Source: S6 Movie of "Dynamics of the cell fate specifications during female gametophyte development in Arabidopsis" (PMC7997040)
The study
The authors culture isolated Arabidopsis thaliana ovules in vitro and film the living female gametophyte, which starts as a cell with several nuclei sharing one cytoplasm and is later partitioned into egg, central, synergid and antipodal cells. They follow nuclei, membranes and cell type-specific markers, and also profile gene expression in isolated cells.

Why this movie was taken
To time cell-specific markers against the formation of cell boundaries. One ovule carries the FGR8.0 marker set plus a membrane marker. Magenta shows two things: plasma membrane (RPS5Apro::tdTomato-LTI6b; in some lines it labels only female gametophyte cells, not surrounding tissue) and nuclei expressing an egg cell marker (EC1.1pro::NLS-3xDsRed). Green shows nuclei expressing a synergid cell marker (LURE1.2pro::NLS-3xGFP). Single panel, confocal, one image every 5 min. The printed clock (hr:min) runs from -03:45 to 17:50; zero is the completion of cell plate formation. Scale bar 20 µm.

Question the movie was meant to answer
When, relative to cell plate formation and changes in cell shape, does each nuclear marker become detectable, and where?

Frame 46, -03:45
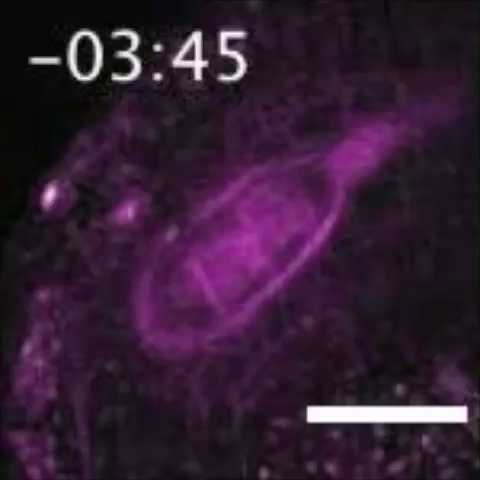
The female gametophyte is developing inside the maternal ovule, before its shared cytoplasm has been divided into cells. In Arabidopsis, one surviving megaspore undergoes three rounds of nuclear division without cytokinesis; the four-nucleate sac already has a large central vacuole, and the third division gives eight nuclei (PMC4430233). Cell plates then partition the sac: an egg and two synergids at the micropylar end, where the pollen tube enters, three antipodals at the chalazal end, and between them a large central cell that inherits two polar nuclei. Nuclear position correlates with fate, so the experiment asks whether egg (EC1.1) and synergid (LURE1.2) programmes become detectable before or after each nucleus has its own cell.

Now, 3 h 45 min before the plates are complete, LTI6b outlines an elongated sac: a broad body about 33 µm long with a rounded, probably micropylar, end, and a narrow, probably chalazal, neck that takes it beyond 40 µm. Diffuse signal inside may come from internal membranes or membrane out of focus. A thin straight line near the rounded end could be a vacuole membrane, an overlying maternal cell wall or a partition; one frame cannot decide. Neither nuclear marker is evident in the sac. The bright spots outside it lie in maternal tissue and are probably autofluorescence.

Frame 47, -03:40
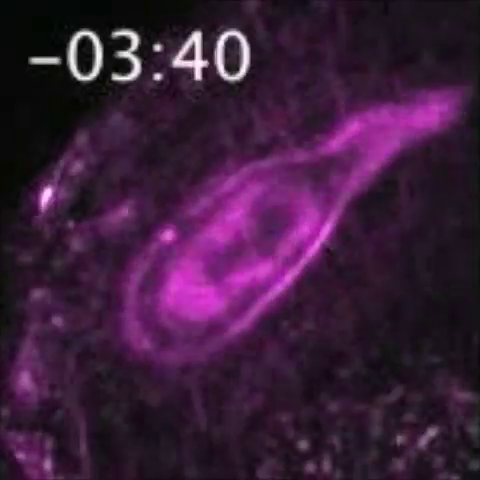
The sac is still a single compartment as far as this section can show, and most of the apparent change probably comes from a different optical plane. Outline, interior and tapered neck all brighten within 5 min, too broadly and too fast to be marker synthesis or growth. The neck is now traceable to its tip, making the whole sac a little over 50 µm long.

Inside, LTI6b-rich material, probably endomembrane in dense cytoplasm, surrounds darker spaces. The clearest, about 5 µm across and toward the tapered end, could be a vacuole or a nucleus, since both exclude a membrane label. The straight line near the rounded end is not visible here, so it does not behave like a fixed partition.

A bright mass now lies near that end. It shares a channel with EC1.1, but its irregular shape and continuity with the membrane signal argue against an egg-marked nucleus. LURE1.2 remains undetected in the sac.

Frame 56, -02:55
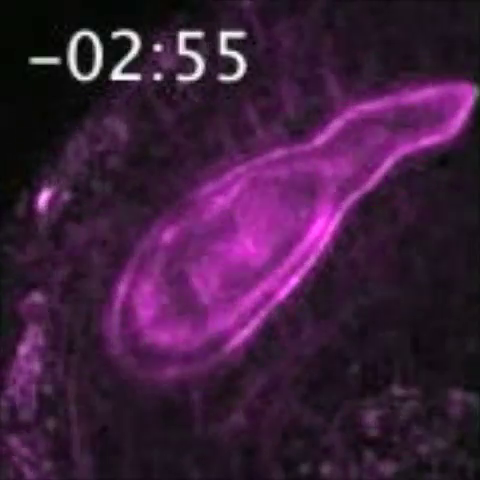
The sac is most likely still an undivided, vacuolate syncytium; the thin lines that now cross it are unlikely to be cell plates. By -03:35 LTI6b marks a straight line several micrometres long between two dark spaces. By -03:25 a second, roughly parallel line lies about 10 µm nearer the rounded end, and both have faded by about -03:05. A companion ovule with labelled nuclei keeps four nuclei and an undivided sac through this period; its first plate appears within about 10 min of the third nuclear division and extends to the opposite flank within roughly an hour. Lines that appear more than 3 h before plate completion and then vanish do not fit that. Membranes between adjoining vacuoles could look like this, as could cross-walls of maternal cells just above the sac, which run at about this angle and spacing.

The neck becomes a crisp plasma membrane outline by -03:20, and the large dark space fills with diffuse signal by -03:00. A changing focal plane may account for much of both, and makes the slightly broader sac weak evidence of growth. The bright mass near the rounded end breaks up instead of persisting as a compact nucleus, arguing against EC1.1. Neither fate marker is detectable yet.

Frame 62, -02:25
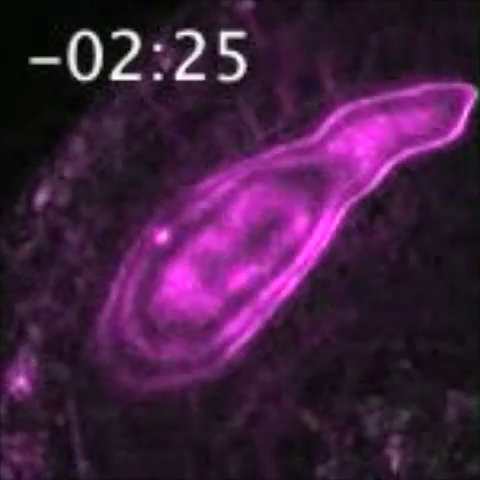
The sac's contents are sorting into dense cytoplasm and clear spaces, but no cell boundary forms. LTI6b signal inside gathers into a broad central mass, separated by a darker gap from the material filling the narrow end. From -02:50 signal appears in the neck, and by -02:25 it reaches well toward the tip. Cytoplasm may be streaming in, although a dip at -02:40, when the whole interior blurs, shows that focus contributes. The dark gaps are probably vacuoles. A bright rim around a dark space several micrometres across survives that blur and could be membrane around a nucleus or a small vacuole.

The straight lines seen earlier cannot be followed here, as expected if they were not cell plates. Nested contours at the rounded end could be tonoplast inside plasma membrane, or an adjoining cell layer.

A compact spot on the flank persists from -02:50, but it is too small and peripheral for a convincing EC1.1 nucleus. LURE1.2 remains undetected.

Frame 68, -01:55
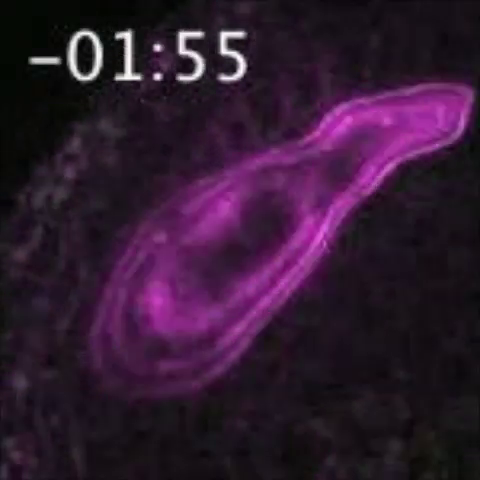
The sac probably holds a large central vacuole, with cytoplasm pressed into a layer around it. The rimmed dark space I left as either nucleus or small vacuole opens into an elongated, two-lobed clearing roughly 10 µm long, bordered by LTI6b-rich material. That size and shape favour a vacuole, which in Arabidopsis normally occupies much of the sac before cellularization. Steady growth is not shown: the clearing widens by -02:15, partly fills again by -02:05, then reopens at -02:00, so cytoplasmic movement or changing focus could contribute.

The base of the neck also clears by -01:55, leaving signal along its edges, so the cytoplasmic inflow I suggested was at most temporary. The final dimming affects the surrounding tissue too and is no evidence of membrane loss.

No complete partition is visible. The flank spot stays put and fades with the rest of the field, and neither EC1.1 nor LURE1.2 is detectable in a nucleus.

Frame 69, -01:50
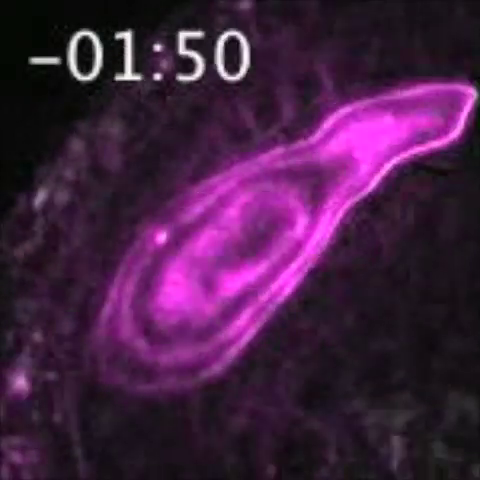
The sac's interior still behaves as mobile cytoplasm around clear spaces, with no new partition. The whole field brightens, maternal tissue and flank spot included, so higher LTI6b signal is not new membrane; the rearrangement is more informative. The central clearing narrows and partly fills, leaving an oval space bounded by an LTI6b-rich rim that is sharpest on the side facing the neck. A darker gap now separates much of this rim from the sac's outer contours. That weakens my picture of one large vacuole with cytoplasm pressed against the sac wall: the dense cytoplasm may instead lie between several vacuoles, or this section may cut through a different level.

Dense signal again fills the neck just beyond a wedge-shaped gap, consistent with cytoplasm moving back in, although refocusing within 5 min could do the same. Its broad, irregular shape and probable chalazal position argue against an EC1.1 nucleus. LURE1.2 remains undetected.

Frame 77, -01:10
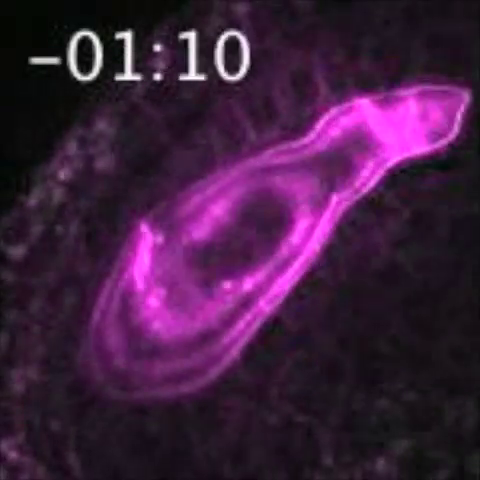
The sac is probably now partitioning at both ends. In the neck, an oblique LTI6b-rich line appears by -01:30, and by -01:15 crossing lines divide the space. By -01:10 a bright band spans much of the neck, with a darker compartment on its inner side. At the opposite end, the flank spot broadens at -01:30, then extends along the sac's edge into a streak about 7 µm long. Near-simultaneous new membrane at both poles fits cell plates, which vesicle fusion would extend between nuclei sharing the cytoplasm. Tonoplasts or folded plasma membrane remain possible, particularly for the streak, since its starting spot had persisted for over an hour.

The chalazal label I gave the neck rests on shape alone: these partitions could enclose antipodals or the egg apparatus.

The central clearing narrows and reopens, consistent with a mobile vacuole. Neither EC1.1 nor LURE1.2 is detectable in a nucleus, so partitioning appears to begin before either reporter.

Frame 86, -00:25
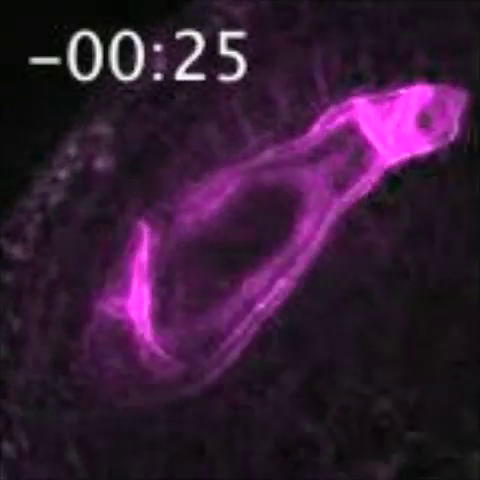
The sac is now building a real partition at its rounded end. The LTI6b streak roughly doubles to about 14 µm: one end stays fixed at the sac's flank while the other advances steadily across the interior, and its leading tip is thin and curved by -00:30. A side branch toward the outer edge appears by -00:40. Directional growth and branching fit a cell plate lengthening by vesicle fusion and joining a second plate, so I now favour that over a tonoplast or fold. Branching walls here would suit egg and synergid boundaries, though orientation remains inferred from shape.

In the neck, the inner boundary sharpens into a straight oblique edge, and a round dark space about 2.5 µm across emerges near the tip by -00:50: a nucleus or small vacuole, perhaps in an antipodal.

Between these partitions the central clearing widens toward the new plate as surrounding cytoplasm thins, probably vacuole expansion in the future central cell. LURE1.2 is undetected; no compact EC1.1 nucleus is visible, although saturated LTI6b could mask a faint one in the neck.

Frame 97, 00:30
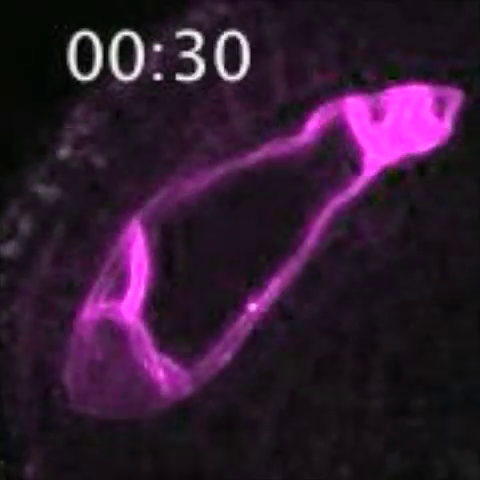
The sac finishes dividing, and the central cell's vacuole then appears to swell. The advancing plate reaches the opposite flank by -00:15, before the clock's zero, and its side branch joins the outer membrane, leaving at least two compartments at the rounded end. The plate then kinks at their junction and the larger compartment, about 13 µm deep and up to 15 µm wide, bulges outward, probably as turgor and wall tension reshape young cells. This supports egg and synergid boundaries there, but identities remain unproven.

In the central cell, dense cytoplasm first gathers beside the neck partition, then largely disappears after 00:10 as the clearing reaches that partition. The double contours along the flanks merge into thin lines, as expected if the vacuole presses cytoplasm and tonoplast against the plasma membrane, although a focal shift may contribute.

Neither reporter is detectable in a nucleus 30 min after completion; the persistent flank puncta are too small, and saturated LTI6b could hide EC1.1 in the neck. Because fluorescent proteins need time to accumulate and mature, fate commitment could still be earlier.

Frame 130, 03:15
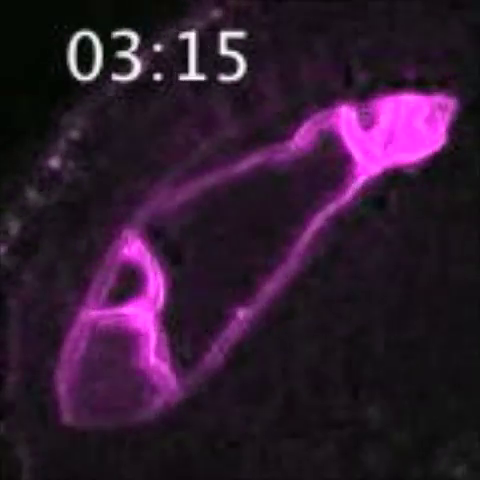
The newly separated cells at the rounded end are now taking on their own shapes. The smaller cell rounds out into the central cell: its free side is already convex by 01:00 and moves about 1-2 µm inward overall. The boundary with its larger neighbour, arched at 00:30, flattens by 02:20. Rising turgor in the smaller cell, with yielding young walls, would explain both changes.

Inside that cell, an oval space about 4 µm across becomes clear by 02:20, with LTI6b-rich material gathered toward the neck side. If the space is a vacuole, this polarity resembles an Arabidopsis egg cell, but it could be an unlabelled nucleus. The larger cell, a synergid candidate, becomes more angular.

In the neck, membrane bands separate dimmer spaces at 01:00-01:25, supporting several small cells, probably antipodals; their later refilling is probably focus or saturation. The central cell keeps its large vacuole.

LURE1.2 remains undetected, and no convincing EC1.1 nucleus appears, so visible reshaping precedes detectable reporters at the rounded end.

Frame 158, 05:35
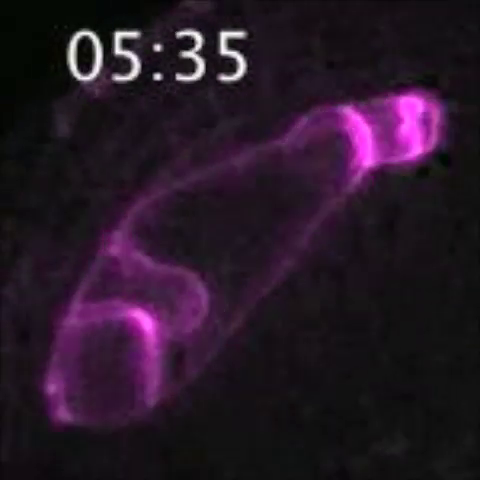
The smaller cell, still my egg candidate, is pushing a rounded lobe into the central cell, while the larger cell starts to mark its outer pole. The egg candidate's free side comes to a corner by 04:00, becomes a distinct lobe by 04:25 and stands about 5 µm further in by 05:35 than at 03:15. The advance is gradual, as local turgor against a yielding young wall would produce, though a second cell entering the section could contribute. From 04:25 the lobe holds a rounded, rimmed body about 5 µm across, perhaps nucleus-bearing cytoplasm, while a dark, vacuole-like space stays beside it until 05:10. That separation supports egg-like polarity, but no unlabelled nucleus is certain.

The larger cell, the synergid candidate, squares into a column. LTI6b becomes enriched at its outer pole, distinct from 05:10. Focus also shifts then, so the start may be earlier, but position and persistence suggest a first sign of the filiform apparatus, the infolded membrane and wall that receive the pollen tube.

Once saturation falls in the neck, cross-bands separate at least two compartments, supporting a short row of antipodals; the central cell's boundary with them is now bowed toward them. No EC1.1 nucleus is evident and LURE1.2 remains undetected, so marked reshaping and the first polar enrichment both precede the reporters.

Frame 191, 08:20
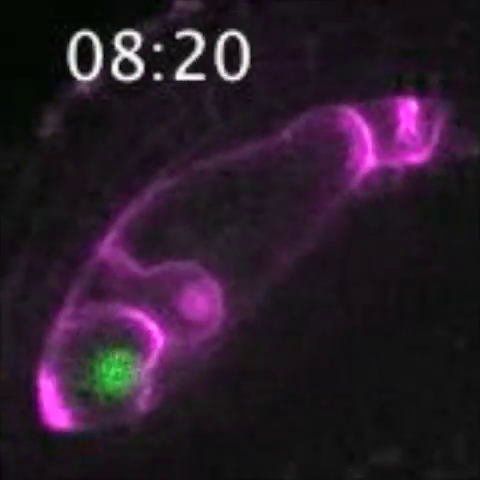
The larger cell has switched on the synergid programme, and the smaller cell is now switching on the egg programme. LURE1.2 is faintly detectable in the larger cell by 06:30, forms a definite nuclear patch by 07:00 and brightens strongly from 07:30 as NLS-3xGFP accumulates. The patch is briefly two-lobed at 07:40-07:55, perhaps because the second synergid's nucleus overlaps it.

In the lobe, a diffuse round patch at 07:20-07:30 stands out no more than the lobe's LTI6b haze did before 06:30, so it cannot be assigned. From about 08:05 the patch brightens steadily and becomes a compact body about 4 µm across by 08:20. This is probably the EC1.1-marked egg nucleus, as it gains far more than the surrounding LTI6b. It lies toward the central cell, with the darker space behind it, so that space is probably the egg's vacuole.

These identities support a micropylar rounded end and antipodals in the neck. The LTI6b band at the synergid's outer pole thickens and saturates by 07:55, as a developing filiform apparatus would. LURE1.2 follows cell separation by more than 6 h and EC1.1 by about 8 h, although promoter activity and commitment may be earlier.

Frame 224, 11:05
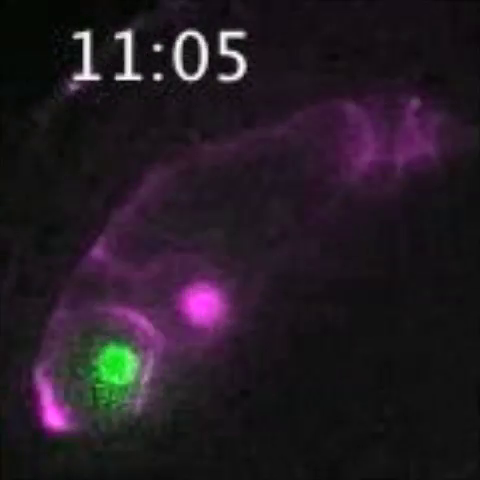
The egg and synergid programmes are now both firmly on, in separate cells. In the lobe, the nuclear patch brightens from 08:20, its core saturates by about 09:30 and it then widens to about 10:40. At 11:05 it stays intense while LTI6b dims along the whole sac, so it cannot be membrane. This confirms EC1.1 reporter building up in the egg nucleus, which holds its place toward the central cell, with the dimmer, probably vacuolar space behind it.

The synergid nucleus gains LURE1.2 and becomes sharply bounded by about 09:15. From 10:10 a dimmer patch comes and goes beside it, toward the micropyle, nearly vanishing at 10:50-11:00. This is probably the second synergid's nucleus at another depth, though leaked cytoplasmic reporter could look similar.

Neither marker is evident in the other cell type, the central cell or the antipodals, whose LTI6b signal falls to less than half while the synergid pole stays saturated. They may be tilting out of the plane or losing the label. Cell outlines barely change, so most visible reshaping preceded this rise. The synergid band broadens until about 09:15, then stops, leaving a filiform apparatus plausible but unproven.

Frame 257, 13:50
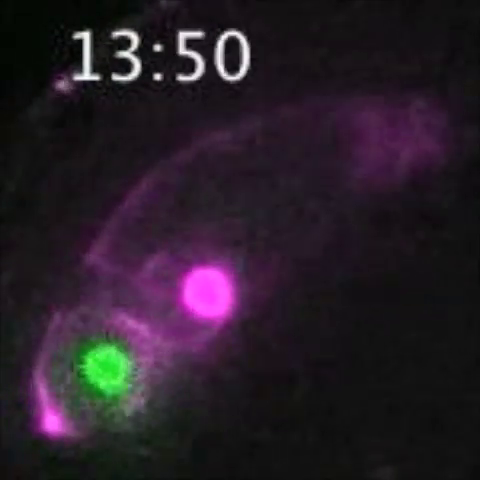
The egg and synergid are consolidating separate programmes. The egg nucleus, already saturated at its core, widens quickly to about 12:00, partly recovering from the focal dip at 11:05, then slowly. Its apparent diameter ends nearly 1 µm larger than before that dip; accumulating NLS-3xDsRed blooming past its edge could explain that without real nuclear swelling. It stays in the lobe facing the central cell, now seen within a rounded membrane outline, with the dimmer, probably vacuolar region still behind it. That supports a polarized egg.

The synergid nucleus remains strongly LURE1.2-positive. The fainter patch beside it merges into an elongated signal by 12:55 and is no longer distinct at 13:50, so a second synergid nucleus remains likely but unproven; faint cytoplasmic haze could contribute.

The central cell's flank, kinked at 11:05, becomes a smooth arc by 12:55, probably through vacuolar turgor, though focus may help. Late blurring of LTI6b in the antipodals and synergid pole is probably focal. Neither reporter appears in the central cell or antipodals.

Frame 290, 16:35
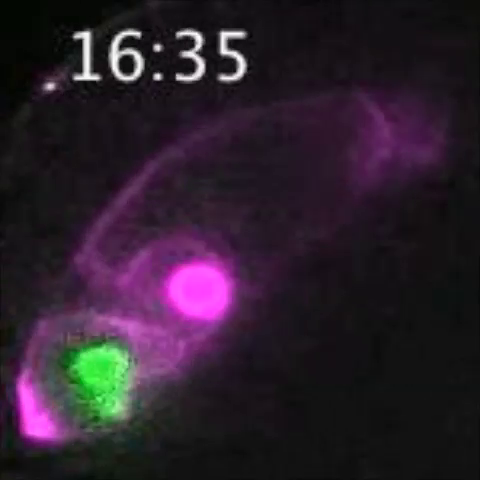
The egg and synergids keep their separate programmes while the synergid pole specializes further. A second LURE1.2 patch on the micropylar side of the first is strong at 14:20, almost gone at 15:10, back by 15:40, replaced by one round signal at 16:15-16:25, and present again at 16:35. It is brightest when LTI6b outlines are crispest, so focus probably explains its coming and going. Its recurrence in one place favours a second synergid nucleus at another depth over leaked reporter, although no dividing membrane is resolved.

The LTI6b-rich band at the synergids' outer pole broadens into a wedge, narrowing only partly at 15:10. This strengthens the case for a developing filiform apparatus, though saturation could exaggerate its width.

The egg nucleus stays in its lobe facing the central cell. Its signal widens by a further 10-20%, still explicable by saturated EC1.1 reporter rather than swelling. The central cell's boundary with the antipodals remains the arc bowed toward them that was present by 05:35, consistent with its turgor exceeding theirs. Neither marker appears in the central cell or antipodals.

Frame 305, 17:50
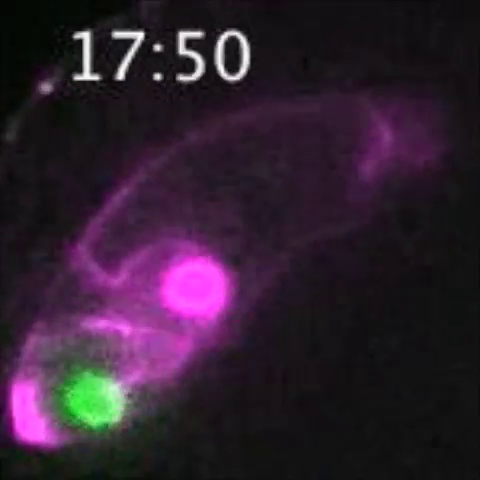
The egg and synergids end with their signals in separate places, but a late shift in the LURE1.2 signal is probably not nuclear migration. That signal changes from two joined lobes into one oval by 17:00, then by 17:10 a round nucleus nearer the micropylar end, leaving a dim space on the chalazal side, probably vacuole. Its centre moves roughly 3 µm, but the LTI6b-rich pole drifts the same way. Its distance from that pole falls from about 10 to 8-9 µm, as it was before 16:30, and a similar single round signal came and went at 16:15-16:25. One synergid nucleus leaving the section while another remains explains this at least as well. In mature Arabidopsis synergids the nucleus lies micropylar to the vacuole, the reverse of the egg, so the final arrangement is plausible but unproven here, as is my two-nuclei count.

The egg's EC1.1 nucleus holds its place toward the central cell. From 16:50 LTI6b brightens along the egg–synergid boundary, which could be stacked membranes or better focus. The thick micropylar band persists, consistent with a filiform apparatus.

By the end, neither reporter is evident in the central cell or antipodals: both appeared more than 6 h after plate completion and stayed in their own cell types.

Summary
The female gametophyte turns one shared cytoplasm into separate cells, which then acquire shape, polarity and distinct gene expression. At -01:55 LTI6b outlines an undivided sac with cytoplasm around clear, probably vacuolar spaces. Partitions appear in the neck and on the flank from -01:30; in a companion ovule such plates start within about 10 min of the third nuclear division. At the rounded end, a plate advances across the sac, reaching the opposite flank by -00:15. By 00:30 the central cell is nearly filled by a clear space, probably its vacuole. The smaller cell beside it becomes convex by 01:00 and gradually pushes out a lobe from about 04:00 to 05:35, probably through turgor against a yielding young wall. LTI6b gathers at the larger cell's outer pole by 05:10. That cell shows LURE1.2 from about 06:30, and a nucleus in the lobe shows EC1.1 by 08:20, identifying synergid and egg. Both signals strengthen and stay separate to 17:50. The egg nucleus lies toward the central cell. Cells in the neck are probably antipodals.

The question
The movie answers this partly: clearly for the order of visible events, less exactly for EC1.1 onset. Neither marker is detectable in a nucleus at -01:55 or 00:30. LURE1.2 appears faintly by 06:30 and definitely by 07:00, only in the larger cell. EC1.1 rises clearly from about 08:05, is compact at 08:20 and is secure by 11:05, only in the smaller cell's lobe. Both therefore follow plate completion by more than 6 h, and follow the main reshaping. EC1.1 shares a channel with LTI6b, so a faint early signal could be hidden. In a companion ovule, a different EC1.1 reporter, not masked by a membrane label in the same colour, is visible in the egg by about 2 h on that movie's own clock. The later EC1.1 here may therefore reflect masking and slow reporter maturation, and LURE1.2 need not be the earlier programme. One ovule cannot show variability.

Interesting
First, the egg builds its lobe before EC1.1 is visible there, and its nucleus then stays beside the central cell. Polarity may therefore precede the detectable egg programme. I am fairly confident of the order, less so of the cause. An early nuclear marker, a tonoplast marker and cytoskeletal inhibitors could test whether nucleus or vacuole leads.

Second, the LTI6b-rich band at the synergid's micropylar pole is distinct by 05:10, over an hour before LURE1.2, and broadens to 17:50. This may be filiform apparatus assembly, which depends on cell polarity and the cytoskeleton (PMC10980338), beginning before the attractant gene is detectable. Confidence is moderate: focus shifts at 05:10 and GFP needs time to mature, but a companion ovule brightens at the same pole. Cell wall staining and z-stacks would test it. The late shift of the LURE1.2 signal is probably two nuclei at different depths, not migration.

Third, the central cell–antipodal boundary bows toward the antipodals by about 05:30, and the micropylar end advances roughly 9 µm between 00:30 and 17:50. Central cell turgor might drive both. Confidence is low: neighbouring maternal tissue moves the same way by more than half that distance, so much of the advance is ovule growth or drift. Osmotic shifts or laser ablation would test the turgor idea.

